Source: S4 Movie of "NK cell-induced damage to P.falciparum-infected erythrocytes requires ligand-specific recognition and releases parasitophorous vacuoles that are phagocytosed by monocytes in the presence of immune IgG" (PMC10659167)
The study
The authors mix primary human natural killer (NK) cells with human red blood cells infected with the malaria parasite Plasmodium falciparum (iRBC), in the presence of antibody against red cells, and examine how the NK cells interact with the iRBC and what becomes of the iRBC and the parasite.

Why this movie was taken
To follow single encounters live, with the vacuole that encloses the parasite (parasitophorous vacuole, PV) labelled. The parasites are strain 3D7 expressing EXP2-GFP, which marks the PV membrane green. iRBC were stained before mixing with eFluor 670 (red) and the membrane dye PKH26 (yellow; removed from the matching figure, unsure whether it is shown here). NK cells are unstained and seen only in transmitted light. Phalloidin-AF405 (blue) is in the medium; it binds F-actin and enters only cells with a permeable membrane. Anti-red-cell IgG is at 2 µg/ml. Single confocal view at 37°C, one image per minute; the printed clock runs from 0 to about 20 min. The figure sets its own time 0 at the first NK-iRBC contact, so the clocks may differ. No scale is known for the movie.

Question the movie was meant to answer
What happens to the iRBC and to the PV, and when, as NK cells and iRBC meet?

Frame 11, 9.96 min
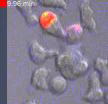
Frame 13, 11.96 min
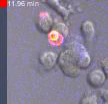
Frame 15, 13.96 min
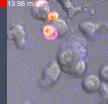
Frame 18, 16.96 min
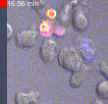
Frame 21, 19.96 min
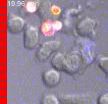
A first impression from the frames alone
Red cells take two courses after permeabilization: ghosts condense without a PV, while the host that keeps its PV stays open. Seen: the separate iRBC's remnant changes from a dim patch at 11.96 min to a bright, compact ghost at 12.96 min. The second body beside the ringed iRBC stays phalloidin-positive but dimmer from 14.96 to 17.96 min, then turns bright and dense at 18.96 min. The ringed iRBC is phalloidin-positive from 10.96 min yet keeps a broad rim and does not condense by 19.96 min. Inference: permeability and skeletal collapse may be separate steps, and collapse may either expel the PV or be resisted by a PV still inside. Three cells and possible focus changes make this only a hypothesis.

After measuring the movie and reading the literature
Late ghost shrinking is unproven, probably focus
Leaky red-cell remnants brighten late in this movie but none of the two loses area when it does, and elsewhere in the paper one emptied ghost stays wide open for over 40 minutes, so losing or keeping the parasite's vacuole does not fix the ghost's shape.

What speaks against the finding comes first. It needs ghosts that lose volume late. There is no z-stack, so volume cannot be tested. Area, the nearest substitute, is lost in 0 of 2 brightenings. The separate remnant grows from 59 to 94 px (frames 13-14), and the second body stays at 83 to 81 px (frames 19-20) while mainly green signal rises near clipping. The first pair had already gone in and out of view in frames 6-10. In S5 a ghost that visibly keeps its vacuole swings from 216 to 76 and back to 145 px, so apparent area in one plane follows focus. I take the late 'condensation' to be most likely optical; this is inference.

What is seen: 1 ringed host in S4 stays open at 164-191 px over nine frames, about twice the area of 2 white bodies. Whether those 2 bodies ever released a vacuole is unknown. The authors say targets T2 and T3 cannot be followed, T2 shows no evident green vacuole at the start, and the second body is joined to the ringed host by a stalk in frames 16-17.

Across the movies, 2 cells clearly lost their vacuole, and they differ. In S5 one cell turns within a minute into a flat bar between NK cells, with its vacuole just outside. Phalloidin and flattening arrive together, so this event shows no delay. In S3 one lysed cell is dragged off its vacuole by an NK cell, as the S3 Fig legend itself says. The empty ring is still open more than 40 minutes later: 702 px before, 601 and 603 px after, with the segmentation failing in one intermediate frame. S3 lacks phalloidin, so conditions differ. The paper's TEM shows 1 ghost collapsed around a vacuole still inside. A vacuole is therefore neither needed nor sufficient for an open ghost in these few cells.

Squeezing by NK cells could explain the S5 bar, but that cell had touched NK cells for about nine minutes before without flattening, and the dragged S3 ghost stayed round. The cause is untested.

The paper reports retained and released vacuoles and a collapsed ghost, and prints the bar in Fig 5D without comment. The nearest outside result opened, PMC3564835, shows vacuoles extruded from phalloidin-labelled red cells after ionophore. What is left as new is the timing of one event in already printed images. Separate channels and z-stacks over many events would decide it.

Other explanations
1. Skeletal collapse as a step after permeability (about 10%). For: phalloidin seen minutes before whitening in 2 S4 bodies. Against: area not lost in 2 of 2; in the S5 event phalloidin signal and bar appear in the same one-minute interval (frame 23->24).
2. Retained PV holds the ghost open, or collapse expels the PV (about 7%). For: S4 ring and the S5 pair. Against: S3 cell lyses between frames 9 and 10 with its PV at the rim; S3 Fig legend states that an NK cell then dragged this ghost membrane away, leaving a free PV; the empty ring measures 702 px attached (frame 14), 601 in 27 and 603 in 65, versus 744-788 px intact (box clipped at neighbours), a 14% change, not a collapse (in frame 58 the segmentation breaks into 286 + 153 px, though the ring is visible). TEM Fig 4A, 1 ghost: collapsed with PV. Caveat: S3 has no phalloidin.
3. Second body is T2, which shows no evident green PV in frames 1-6, so it lost none (about 40%, compatible with the best explanation). T2/T3 fates untraceable per the authors.
4. White means GFP or other green material, not density (about 25%): green is what jumps, and PKH26 is removed from Fig 5 yet bodies are white. Channels merged, cannot be run.
5. Second body is membrane pulled from the ringed host (about 15%): joined by a stalk in frames 16-17.

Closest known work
Nearest: PMC10659167 (source, opened): retained/released PV, one collapsed ghost with PV, one dragged empty ghost; does not compare ghost shape with PV fate. PMC3564835 (opened, passages): ionophore-treated P. falciparum schizonts with unlabelled PV extruded from phalloidin/glycophorin-labelled red-cell membrane, shed membrane, and the statement that cytoskeleton digestion removes resistance to shrinkage; same PV extrusion and stain, different trigger, no NK cells. PMC10097772 (opened, passages): electroporated uninfected red cells contract to small ghosts within about 1 s of haemolysis; shrinkage with lysis, not minutes later. PMC5824807 (opened, passages): P. berghei gametocytes; red-cell membrane vesiculates, sometimes collapses after equinatoxin. PMC6019063 and PMC8170093 (opened, passages): NK ADCC and granulysin/perforin lysis; no ghost-shape result found. Hale 2017 (cytoskeleton collapse in egress) known only as a citation in PMC5824807, not read. Left as new: only one S5 event in which flattening and PV release fall within about a minute or two; its images are already printed in Fig 5D.

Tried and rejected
Shrinkage at the two reported steps: none, 0 of 2. The area measure does register the S5 change, but also registers a 216->76->145 px swing in the PV-holding ghost, so it cannot prove real size change in either direction; this also weakens my own reading of the S5 bar and any claim that the PV-holding S5 ghost kept a constant size. Automatic ring fit in S3 was unstable, including on the control ghost, and was replaced by segmentation, which itself breaks in frame 58. Summed signal and green/blue ratio: limited by clipping and merged channels. Squeezing as cause: untested, with evidence against from three bodies (S5 T2 before frame 24, S3 ghost, S4 disc).

